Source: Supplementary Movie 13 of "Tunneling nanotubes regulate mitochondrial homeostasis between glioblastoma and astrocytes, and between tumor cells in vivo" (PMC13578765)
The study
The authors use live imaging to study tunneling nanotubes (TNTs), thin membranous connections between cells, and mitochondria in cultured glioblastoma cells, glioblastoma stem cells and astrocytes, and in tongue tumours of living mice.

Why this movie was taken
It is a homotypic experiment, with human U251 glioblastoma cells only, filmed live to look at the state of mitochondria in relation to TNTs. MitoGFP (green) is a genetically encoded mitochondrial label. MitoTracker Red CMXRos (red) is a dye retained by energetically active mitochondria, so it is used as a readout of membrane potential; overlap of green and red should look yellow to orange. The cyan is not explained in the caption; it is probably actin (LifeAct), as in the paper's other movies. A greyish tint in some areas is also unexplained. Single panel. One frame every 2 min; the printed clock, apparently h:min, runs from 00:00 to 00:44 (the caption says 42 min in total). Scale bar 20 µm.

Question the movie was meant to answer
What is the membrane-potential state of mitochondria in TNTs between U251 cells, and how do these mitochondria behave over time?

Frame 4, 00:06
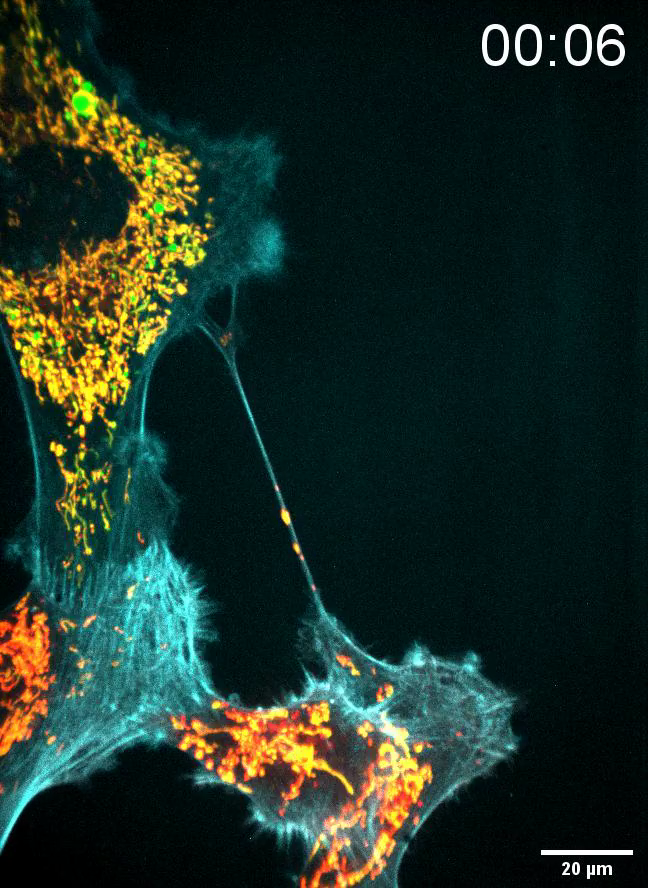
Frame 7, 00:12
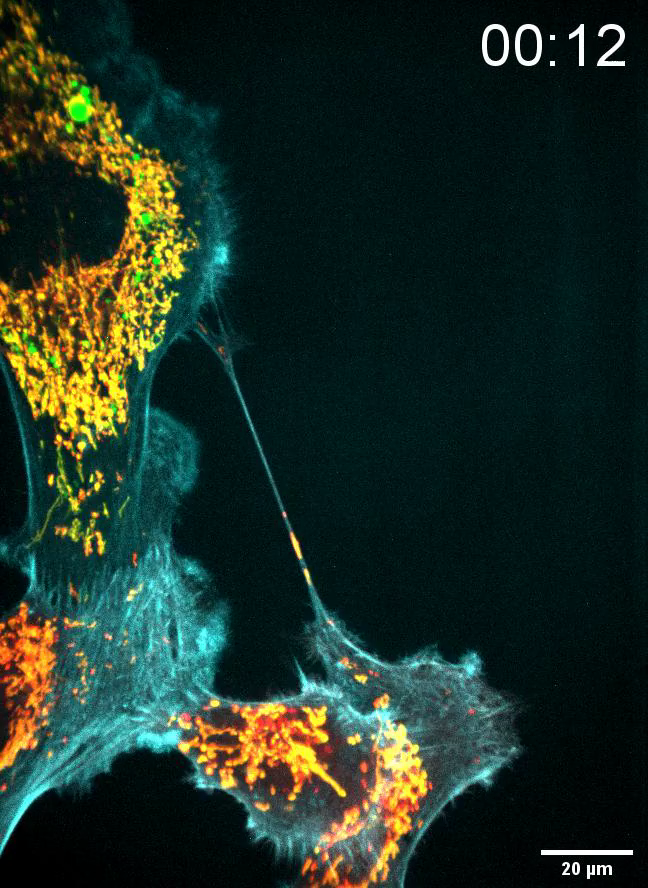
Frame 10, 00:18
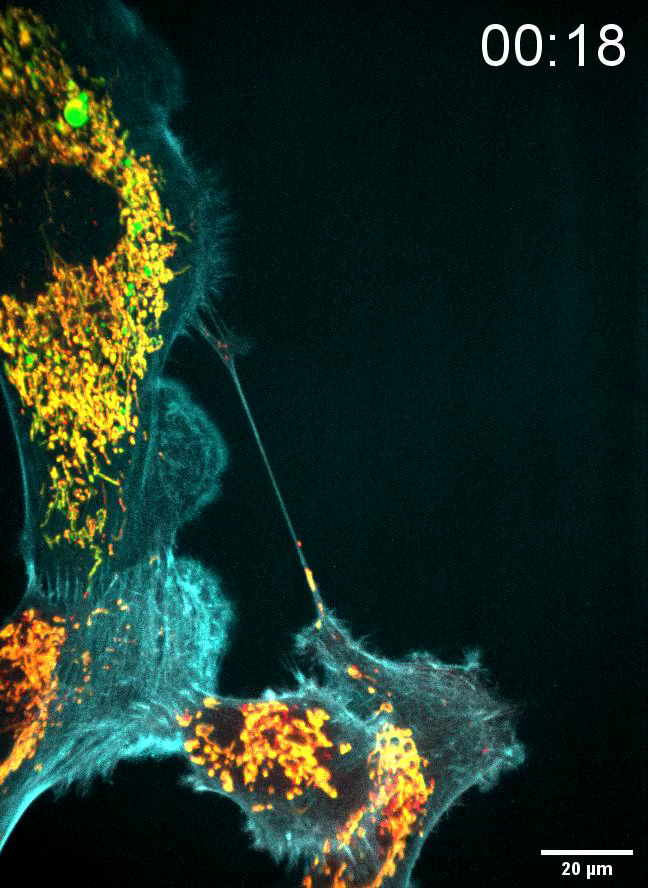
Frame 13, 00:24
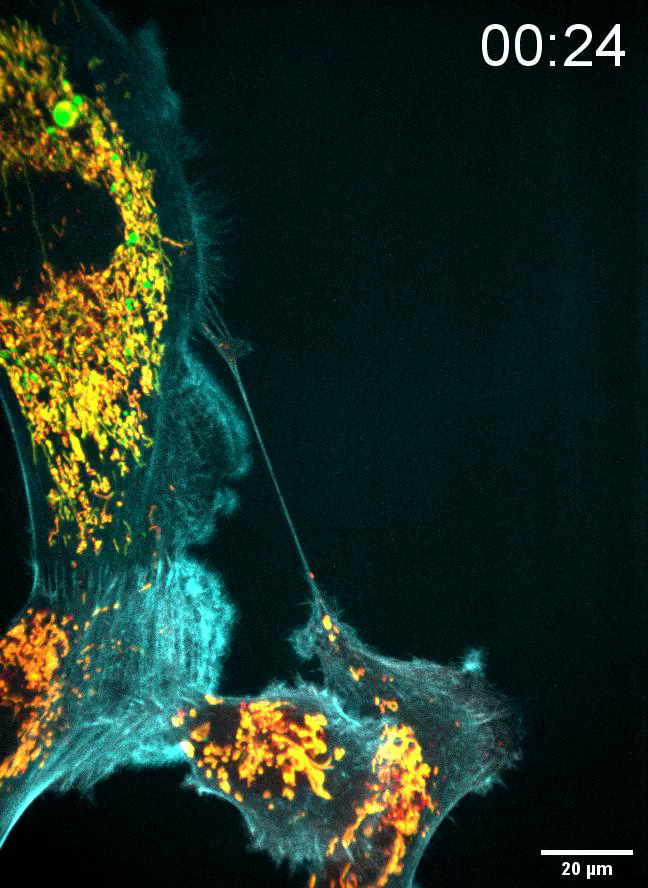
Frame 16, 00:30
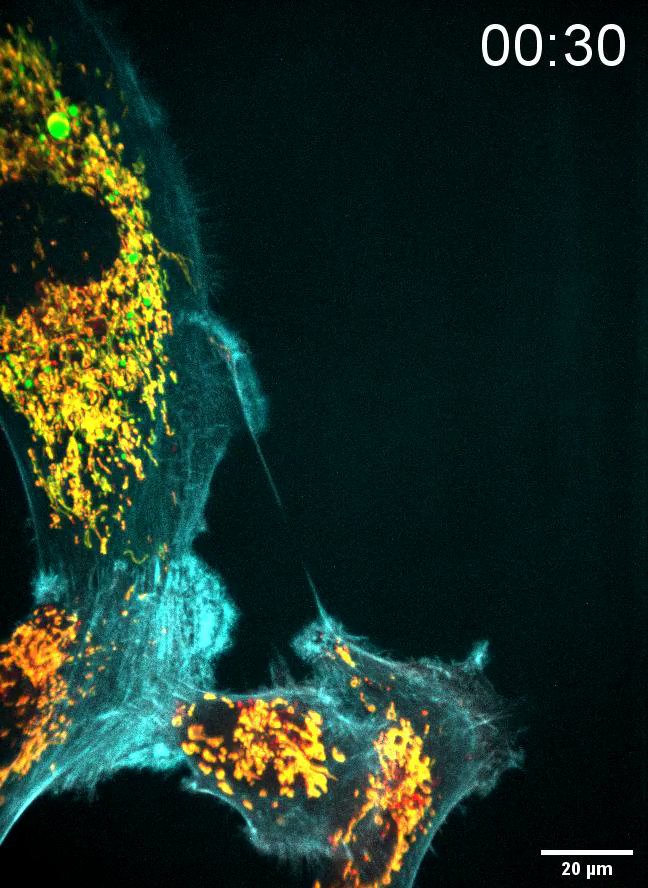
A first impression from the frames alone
The bridge's upper root becomes a stranded pad held by thin fibres, with dye-rich bodies trapped in it, and is later covered again by lamella. Seen: as the upper cell's lamella retracts (about 00:06-00:10), the fork hardly moves. It remains as a small actin patch joined to the cell by a few fine fibres until about 00:26, and holds small dye-rich bodies with little MitoGFP. From 00:26-00:32 new lamella spreads over it. Known: retraction fibres can carry cell material, and migrasomes on such fibres can receive damaged mitochondria in other cells. Inference: during this period the pad may be only narrowly connected to the cytoplasm, which would explain why nothing enters the tube. The fixed pad also suggests substrate adhesion, so part of this bridge could have arisen as a retraction fibre. The fate of mitochondria in such a pad (exported, stranded or rescued) is not covered in the background.

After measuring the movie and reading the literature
Bridge's fixed foot is bared, then re-covered
In one film of tumour cells, the end of a bridge between two cells stayed in place as a small patch holding a few mitochondria while the cell edge pulled back, leaving thin fibres, and the cell later spread over it again.

What cannot be tested comes first. The film has no z-view, adhesion marker or membrane label, so whether the pad touches the substrate, exchanges cytoplasm freely, or belongs to one cell or the other stays open.

The event is real, and it is one event on one bridge. The bridge meets the upper cell through a narrow fork holding a few mitochondria. The cell's edge falls back about 17 µm, yet the tube just below the fork stays within 1.1 µm in 20 of 23 frames. A small flat actin patch remains, joined to the cell by fibres with dark gaps between them in all 15 frames to 00:28; in all 8 later frames lamella fills the gaps (images). A mitochondrial cluster ends the film about 1.4 µm from where it began.

The interpretation is partly supported. A fixed patch suggests anchorage, which is inferred. Isolation is not shown: one body probably moved about 3 µm along the left leg, although its identity rests on nearness between frames. Low MitoGFP is only partly secure. Pad bodies are low in 10 of 10 late detections, against 16 of 25 neighbours that are clearly higher, but bright actin itself lowers this ratio. Migrasome export is unlikely, since no swelling or release is seen and the pad is re-covered.

The pad's ownership is uncertain. Its tip carries more red than three upper-cell references at equal actin brightness in 7 of 7 frames, but only about half or less of the lower cell's. Against a lower-cell origin, the fibres joined to the upper cell are raised as well, and the tube's upper third reaches the upper-cell level late in the film. Dye halo from nearby mitochondria could explain the tint.

Movie 1 is a partial parallel: a bridge foot is covered and bared by the partner's lamella several times, but it drifts by roughly 6 µm, and no stranding fibres are seen. Both cells there carry the same red label, so it says nothing on ownership. The exact event repeats in 0 of 4 films opened.

The paper cites the film only for dye-positive mitochondria in the tube. The reviewer figure prints the pad without describing it; the final supplementary figure was not supplied. Anchored TNT ends, dislodgement and retraction-fibre forks are known. What is left as new is a single filmed example of a bridge foot bared and re-covered. Separate membrane colours with z-stacks would decide whose it is.

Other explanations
1. Retraction-fibre root of the upper cell (a form of the best explanation), about 0.5. For: fibres run to the receding edge and lengthen with it. Against: pad tip redder than upper-cell references in 7 of 7 frames.
2. Foot of the lower cell's protrusion resting on the upper cell, about 0.25. For: that same red. Against: it is well below the lower cell's (10-15 versus 27-31); fibres are raised too; the tube loses it late. Movie 1 does not help decide, since both cells there carry the red mitochondrial label and the red foot could hold a mitochondrion.
3. Halo or diffuse dye from mitochondria, or display and compression, as cause of the red, about 0.5 as a cause of the tint. For: raised red lies where mitochondria are. Against: masked by 4 px and seen at the pad tip.
4. Migrasome export, about 0.05. Against: flat patch that held mitochondria before stranding, no swelling or release seen, re-covered.
5. Drift or bleaching, under 0.03: edge and fork move independently.

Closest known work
PMC13237313 (opened, passages): nearest. TNT formation by protrusion or cell dislodgement, and N-cadherin at the connection between TNT and target cell. Same: anchored end and cells parting. Left as new: one filmed case of a mitochondria-holding foot bared by lamella retraction and then re-covered; the passages read do not describe it.
PMC11349668 (opened, passages): migrasomes at ends or forks of retraction fibres, and export of damaged mitochondria. Same: a fork on fibres. Differs: no swelling or release here.
PMC9023195, PMC10598779, PMC10711657, PMC11257967: search results only. PMC8967236 could not be opened. The search was of titles and abstracts, so absence is weak evidence.

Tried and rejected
Assigning the bodies to a cell by green/red: rejected, because bright actin lowers the ratio and tube bodies (0.10) are as low as pad bodies. First matched-brightness table let halo and lamella into the windows; redone with controls. One run returned nothing, redone in a check. My earlier statements that the fibres have near-upper-cell hue, that the fork moved under 1 µm, that a body moved 6 µm, and that Movie 1's foot stays in place and belongs to the far cell were too strong and are corrected here. The Movie 1 tracker lost the foot in several frames (3, 5, 15, 17) and followed another object from frame 55.

